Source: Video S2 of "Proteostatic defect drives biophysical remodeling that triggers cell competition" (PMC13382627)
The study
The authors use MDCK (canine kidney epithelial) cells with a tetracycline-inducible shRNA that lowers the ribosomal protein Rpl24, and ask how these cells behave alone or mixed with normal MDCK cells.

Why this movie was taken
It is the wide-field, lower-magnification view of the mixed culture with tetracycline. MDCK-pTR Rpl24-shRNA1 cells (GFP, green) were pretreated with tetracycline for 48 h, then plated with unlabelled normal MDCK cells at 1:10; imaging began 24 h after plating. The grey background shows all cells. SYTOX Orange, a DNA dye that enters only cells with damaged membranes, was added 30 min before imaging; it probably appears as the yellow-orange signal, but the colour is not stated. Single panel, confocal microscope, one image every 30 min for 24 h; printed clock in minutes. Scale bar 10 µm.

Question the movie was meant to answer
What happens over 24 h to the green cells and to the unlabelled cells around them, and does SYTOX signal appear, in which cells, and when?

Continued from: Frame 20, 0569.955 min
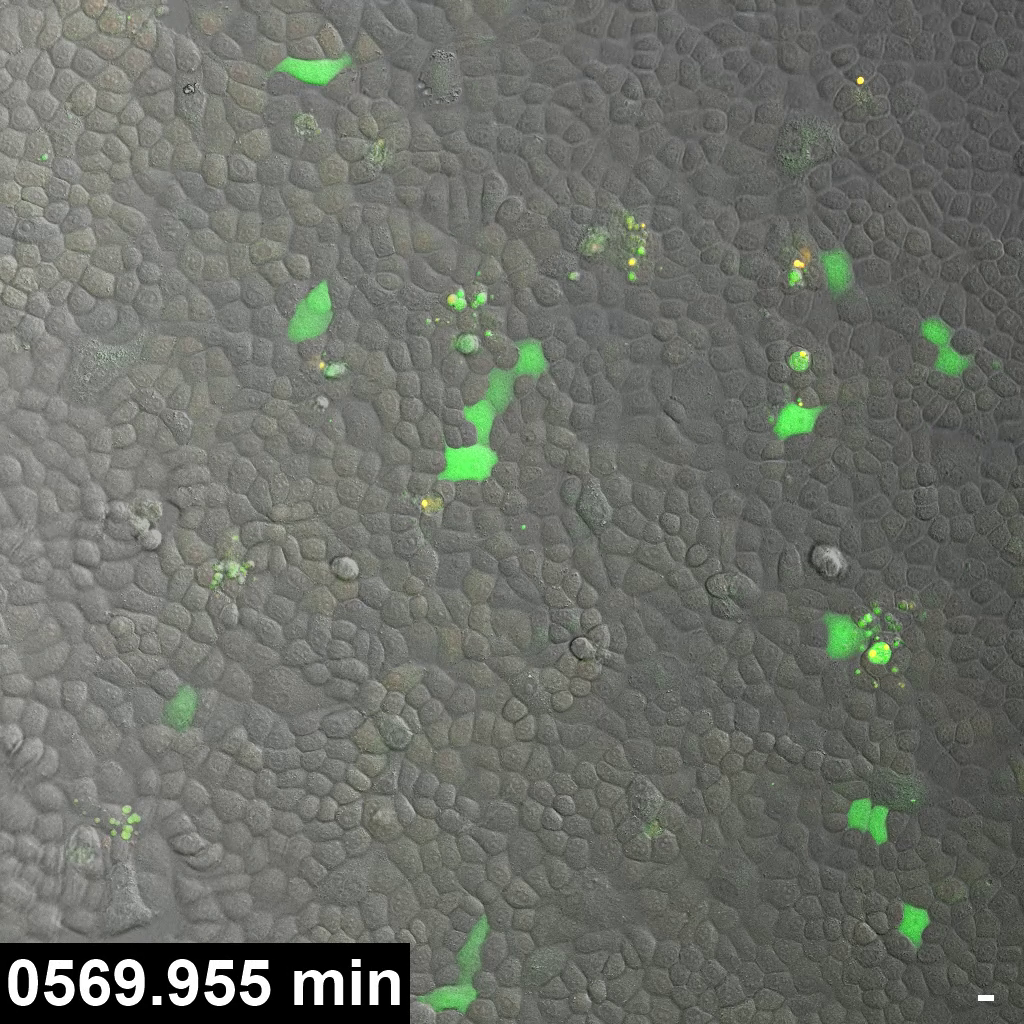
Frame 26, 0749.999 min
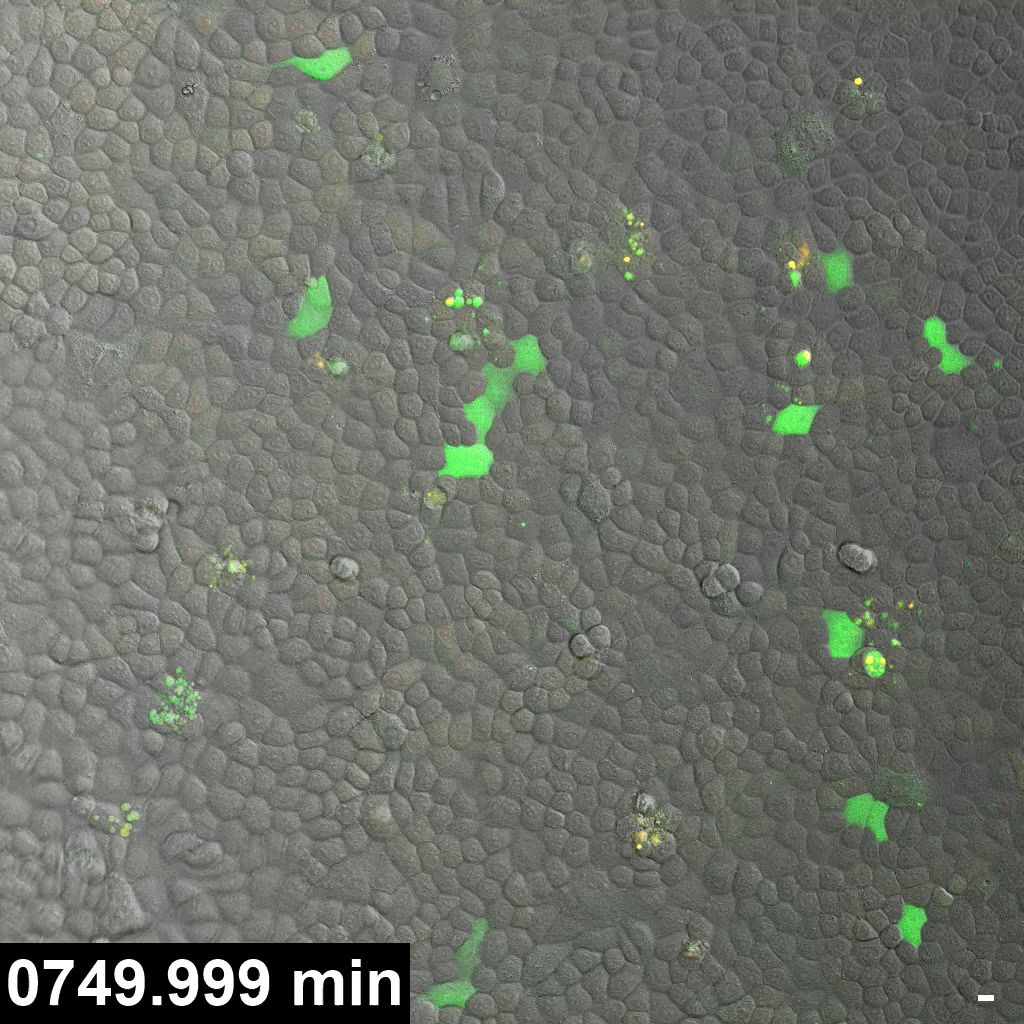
Another Rpl24-depleted cell has now died, so the lull was not the end of killing. An isolated, dim GFP cell among unlabelled neighbours is spread at 570 min, is contracted, brighter and already beaded at its edges by 600, and becomes a loose vesicle cluster by 690 to 750. Most vesicles keep GFP without clear SYTOX, again fitting apoptotic fragmentation before any rupture. Having survived more than nine hours, this cell shows that surviving the early wave did not mean lasting tolerance.

Two cells without uniform GFP also die within the sheet by 600 min. One is a large, granular cell that is spread at 570 and shrunken with SYTOX spots 30 min later, beside a faint GFP patch; the other shrinks among normal neighbours with one SYTOX spot. They are probably normal cells, or cells whose GFP was too weak to see, so death is not confined to obvious Rpl24-depleted cells. Contraction and dye entry come closer together here than in most GFP deaths.

A normal cell pressed against a GFP pair rounds at 570 min and is two daughters by 600, so the majority is proliferating around its depleted neighbours. The round V-pair corpse shrinks into a compact body with a SYTOX cap while retaining GFP, and the isolated GFP daughters lie flush together, still alive.

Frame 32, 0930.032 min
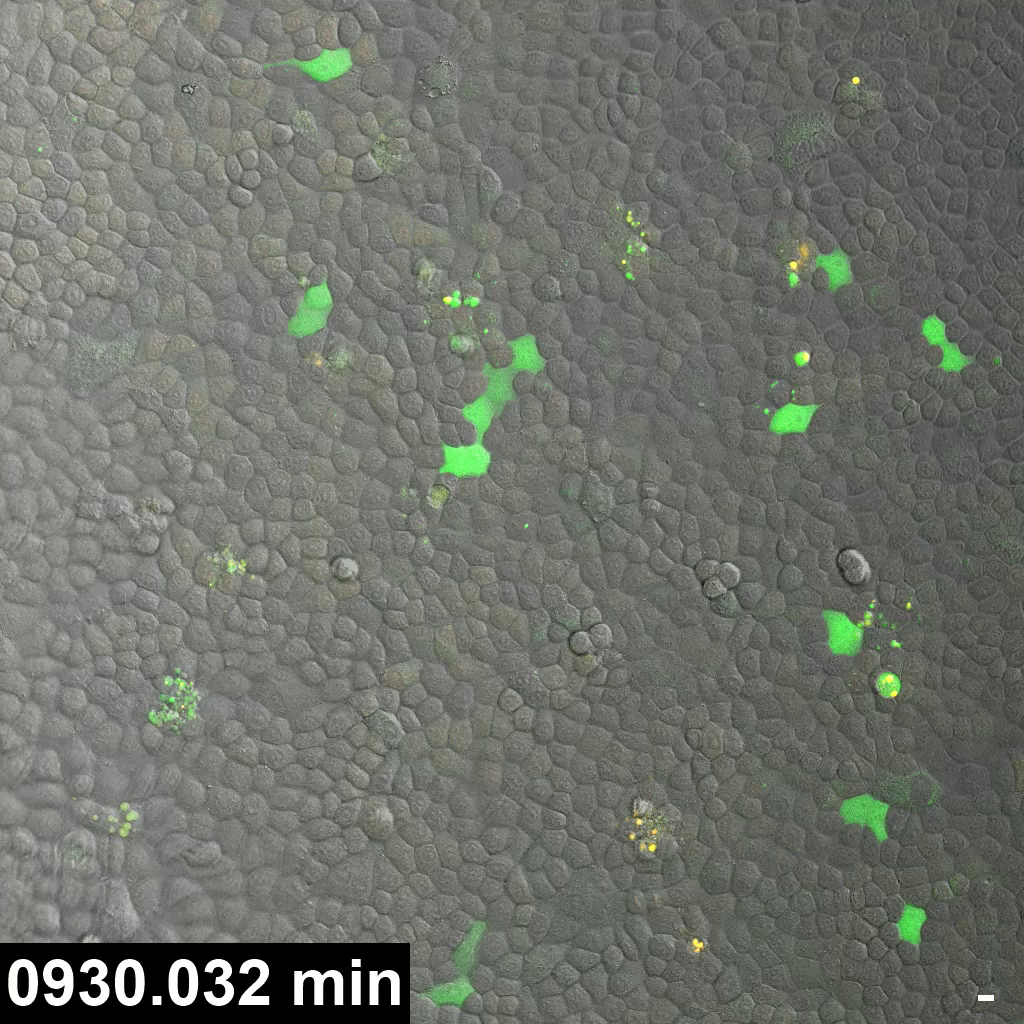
The surviving Rpl24-depleted cells pass another three hours without a collapse or a visible division. Each stays spread and evenly filled with GFP, free of SYTOX, including those beside dead partners and the four-cell chain. Dying debris is therefore not enough to kill its neighbours. The GFP cell beside the ruptured corpse becomes deeply notched by about 870 min where a rounded normal cell lies against it, then begins to fill out by 930, so this indentation is not by itself a step of death.

Corpses continue to degrade. The bead cluster from the latest death shows small SYTOX spots by 870 min, about four and a half hours after contraction, again placing permeabilization last. The GFP-poor corpse near the lower edge brightens into compact SYTOX spots by about 900 min, probably as its condensed DNA becomes more exposed.

One old GFP corpse, a faint, rounded remnant of the first pair to die in the upper sheet, glides roughly 85 µm between 780 and 840 min and comes to rest beside another bead cluster, while the cells beneath keep their places. The round, SYTOX-spotted body also moves about 9 µm away from its spread GFP neighbour in the last half hour. Both are probably lying loosely on top of an intact sheet, which fits extrusion, although no side view confirms it.

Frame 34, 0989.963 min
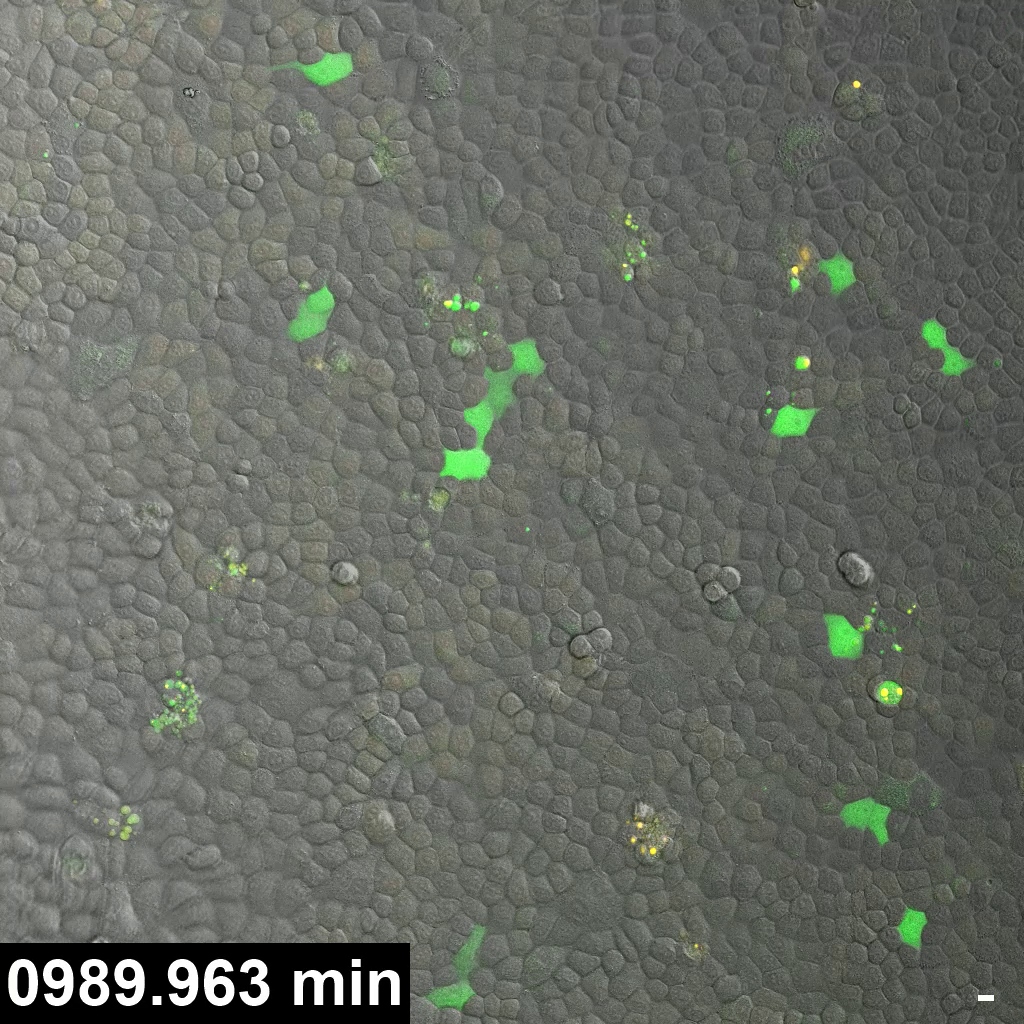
The surviving Rpl24-depleted cells get through another hour without dying or dividing. All stay spread, evenly filled with GFP and free of SYTOX, including the four-cell chain and those touching old debris. The GFP cell beside the ruptured corpse still has drawn-out corners and looks slightly star-shaped, but its sides are less concave than they were two hours ago. It is recovering from the earlier indentation, and nothing marks it as dying.

The visible activity is again in corpses. The round dying body still keeps its GFP, and its two SYTOX masses, already separate for several hours, grow brighter, the larger by roughly half. They are probably condensed nuclear fragments gaining dye through a partly leaky membrane. Their changed arrangement suggests that the body rolls, as expected if it is loosely held. The small SYTOX-positive cluster near the lower edge loses most of its signal by 960 min and is nearly dark by 990, although the larger cluster nearby stays bright. Its DNA has probably been degraded or carried off as fragments detached; engulfment is possible but not shown. SYTOX therefore marks only part of a corpse's history, and later counts would miss some deaths.

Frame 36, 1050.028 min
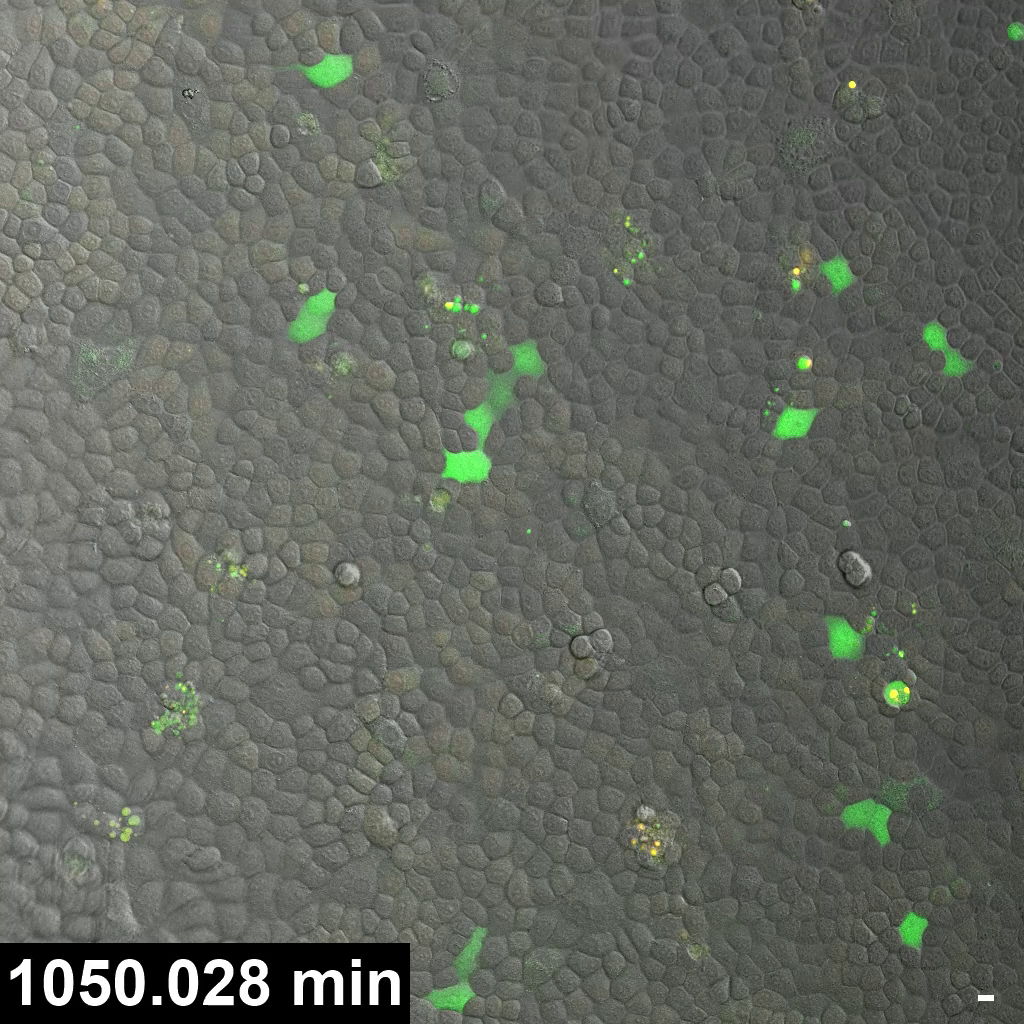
The Rpl24-depleted cells already in view survive another hour without a collapse or clear division. All stay spread, evenly filled with GFP and free of SYTOX, as expected if death is now a rare event. The star-shaped cell beside the ruptured corpse keeps relaxing and is now closer to a diamond. Its drawn-out corners were therefore a reversible shape change, as junctional tension shifts in a packed sheet, and not an early step of death.

A rounded GFP body appears at the edge of the field by 1020 min and holds its position at 1050. The neighbouring sheet did not shift to bring it in, so it is probably a loose or rounding cell, but its earlier state was out of view.

The round SYTOX-spotted corpse moves slightly further from its spread neighbour and its nuclear masses change arrangement again, supporting weak attachment. The small cluster near the lower edge loses its last bright SYTOX spot by 1020 min, while the larger cluster stays positive, so corpse clearance is uneven.

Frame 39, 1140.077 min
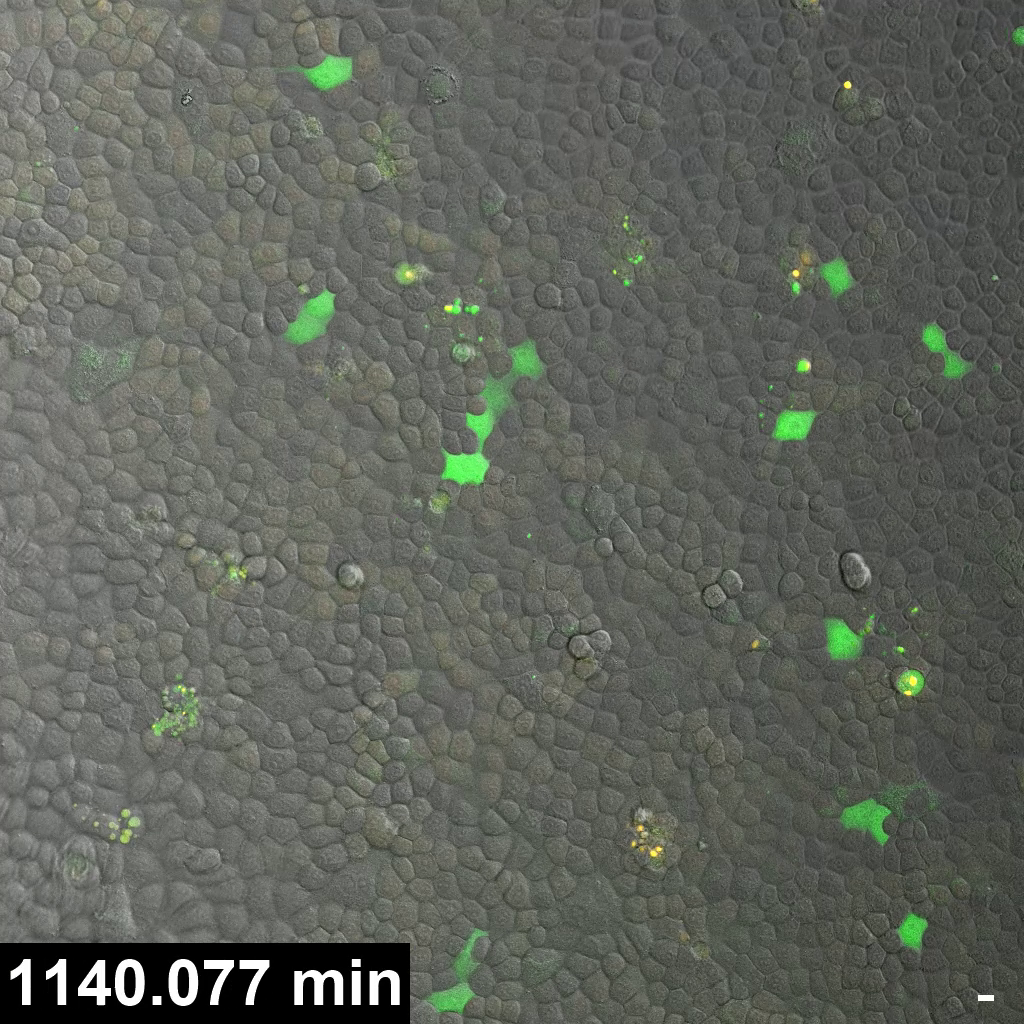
The Rpl24-depleted cells survive another 90 min without collapse, all still spread and free of SYTOX, while the normal cells around them go on dividing. A normal cell against the four-cell chain rounds up at 1110 min, denting the chain, and is two daughters stacked along its side at 1140. Other rounded, unlabelled neighbours indent the chain too, and its lowest cell has more concave edges between pointed corners. The normal cells may be under higher pressure as they multiply, or the GFP cells may be softer or pulling inward. The star-shaped cell that relaxed earlier warns against reading this as commitment to death.

A cell without visible GFP dies in place within the sheet. At 1110 min the site is ordinary flat cells; by 1140 one is a small, shrunken body with a SYTOX spot, so contraction and dye entry fall within the same half hour. It is probably a normal cell, or one whose GFP is too weak to see.

The faint corpse that had drifted to the upper bead cluster moves away again from 1080 min, and its SYTOX-like centre brightens. Since it carried a spot hours ago, this is more likely a changed orientation or focus than new leakage. Another bead cluster becomes more compact as rounded normal cells crowd it, possibly through clearance, though engulfment is not shown.

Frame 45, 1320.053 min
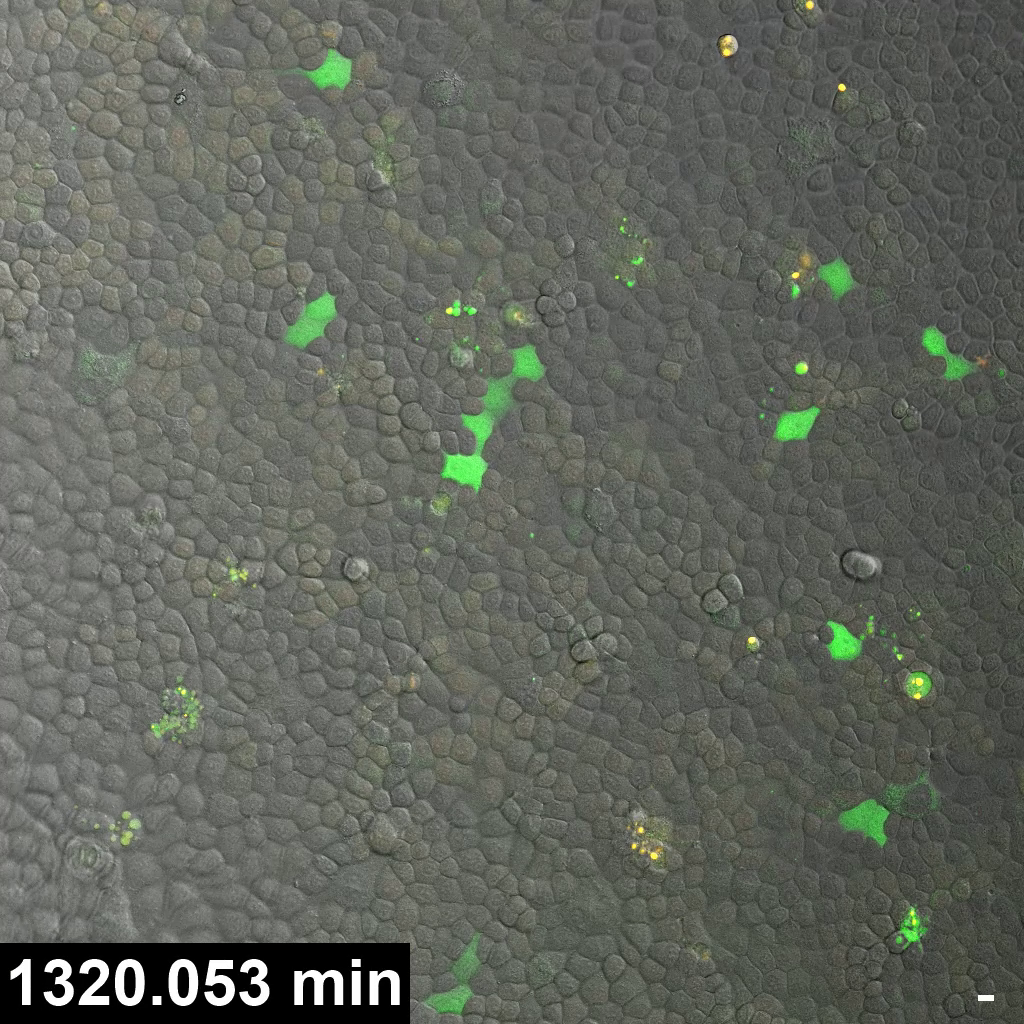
Another Rpl24-depleted cell now dies, about 21 h into imaging, so scattered elimination continues among long-term survivors. This isolated GFP cell, surrounded by normal cells, stays spread until 1230 min, contracts by 1260, breaks up by 1290 and is a cluster of beads by 1320. The sequence repeats earlier deaths and supports one stereotyped, probably apoptotic programme whose trigger time varies. Small SYTOX-like spots are visible by 1290 min, about half an hour after contraction, so permeabilization follows sooner here than in some earlier corpses.

The other spread GFP cells survive. The indented four-cell chain does not collapse, which confirms that such concavity alone is not commitment to death, while the GFP cell beside the round SYTOX-positive corpse becomes more deeply notched where a rounded normal cell lies against it.

A large, granular cell without GFP also dies in the sheet: it contracts by 1170 min without SYTOX and is a round body with two SYTOX spots by 1200. It is probably a normal cell, and it follows the same order of contraction, then leakage. The GFP-poor cell that died by 1140 has rounded up and seems to lie inside a neighbour's outline, which may be engulfment. One old GFP corpse dims by 1230 min, and a similar faint body lies above the chain at 1320, probably the same one, moved because it was loosely attached.

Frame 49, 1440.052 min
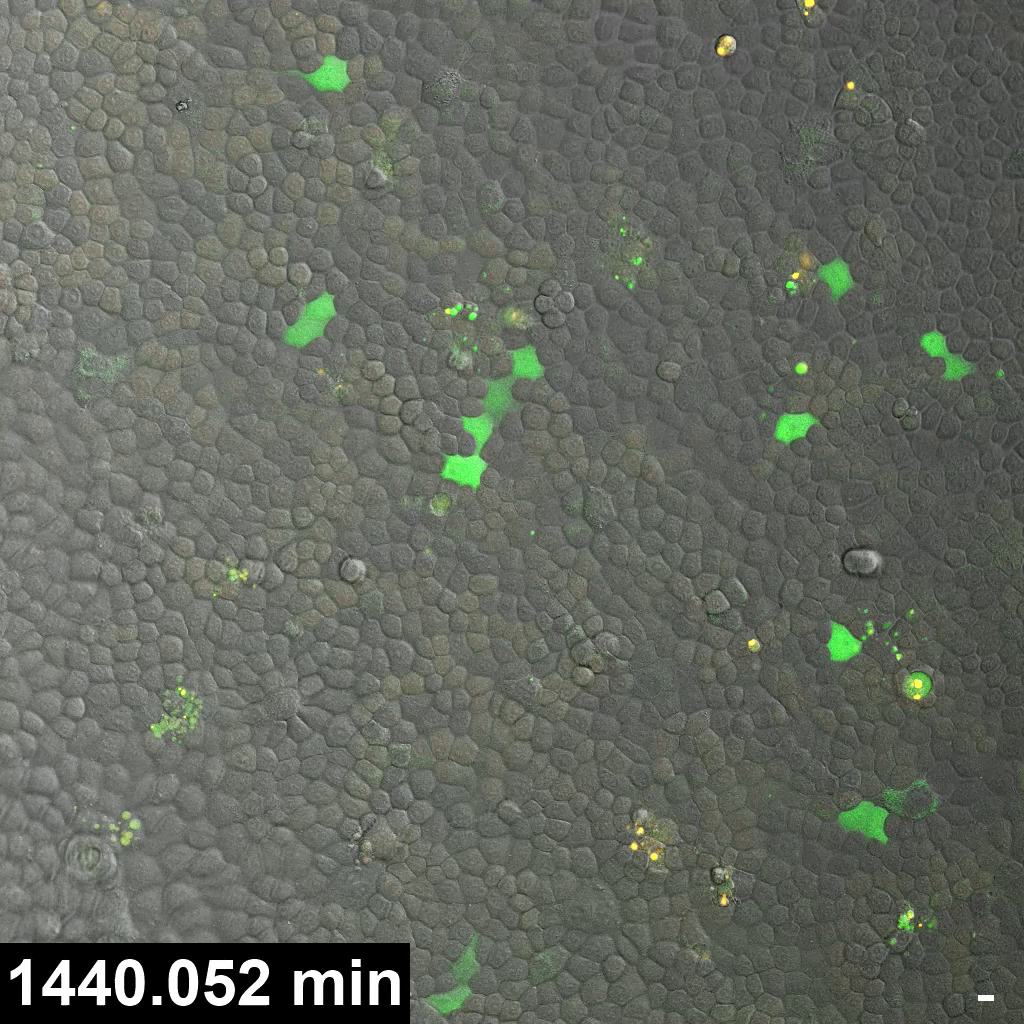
Another cell without a bright GFP precursor dies within the sheet, adding to the few GFP-poor deaths seen since 600 min. Near the large SYTOX-positive cluster, a faint granular patch appears among normal cells by 1350 min and becomes a shrunken body with a SYTOX spot by 1380. It could be a normal cell or a GFP cell too dim to recognise, since dying cells can also autofluoresce.

The GFP cell that had beaded by 1320 min loses much of its GFP by 1380, while a separate SYTOX spot appears beside the remnants. Its membranes probably gave way within about two hours of contraction, sooner than in many earlier corpses.

No bright, spread GFP cell collapses. The notched one near the round corpse fills out again, another reversible deformation, while the survivor of the V-pair is newly dented by a rounded normal neighbour at the end. After 24 h, about half of the starting Rpl24-depleted cells persist within an intact, more crowded sheet. Losses have fallen far more heavily on GFP cells than on the much larger unlabelled population, but only comparison with a pure Rpl24-depleted culture can show whether normal neighbours drove them.

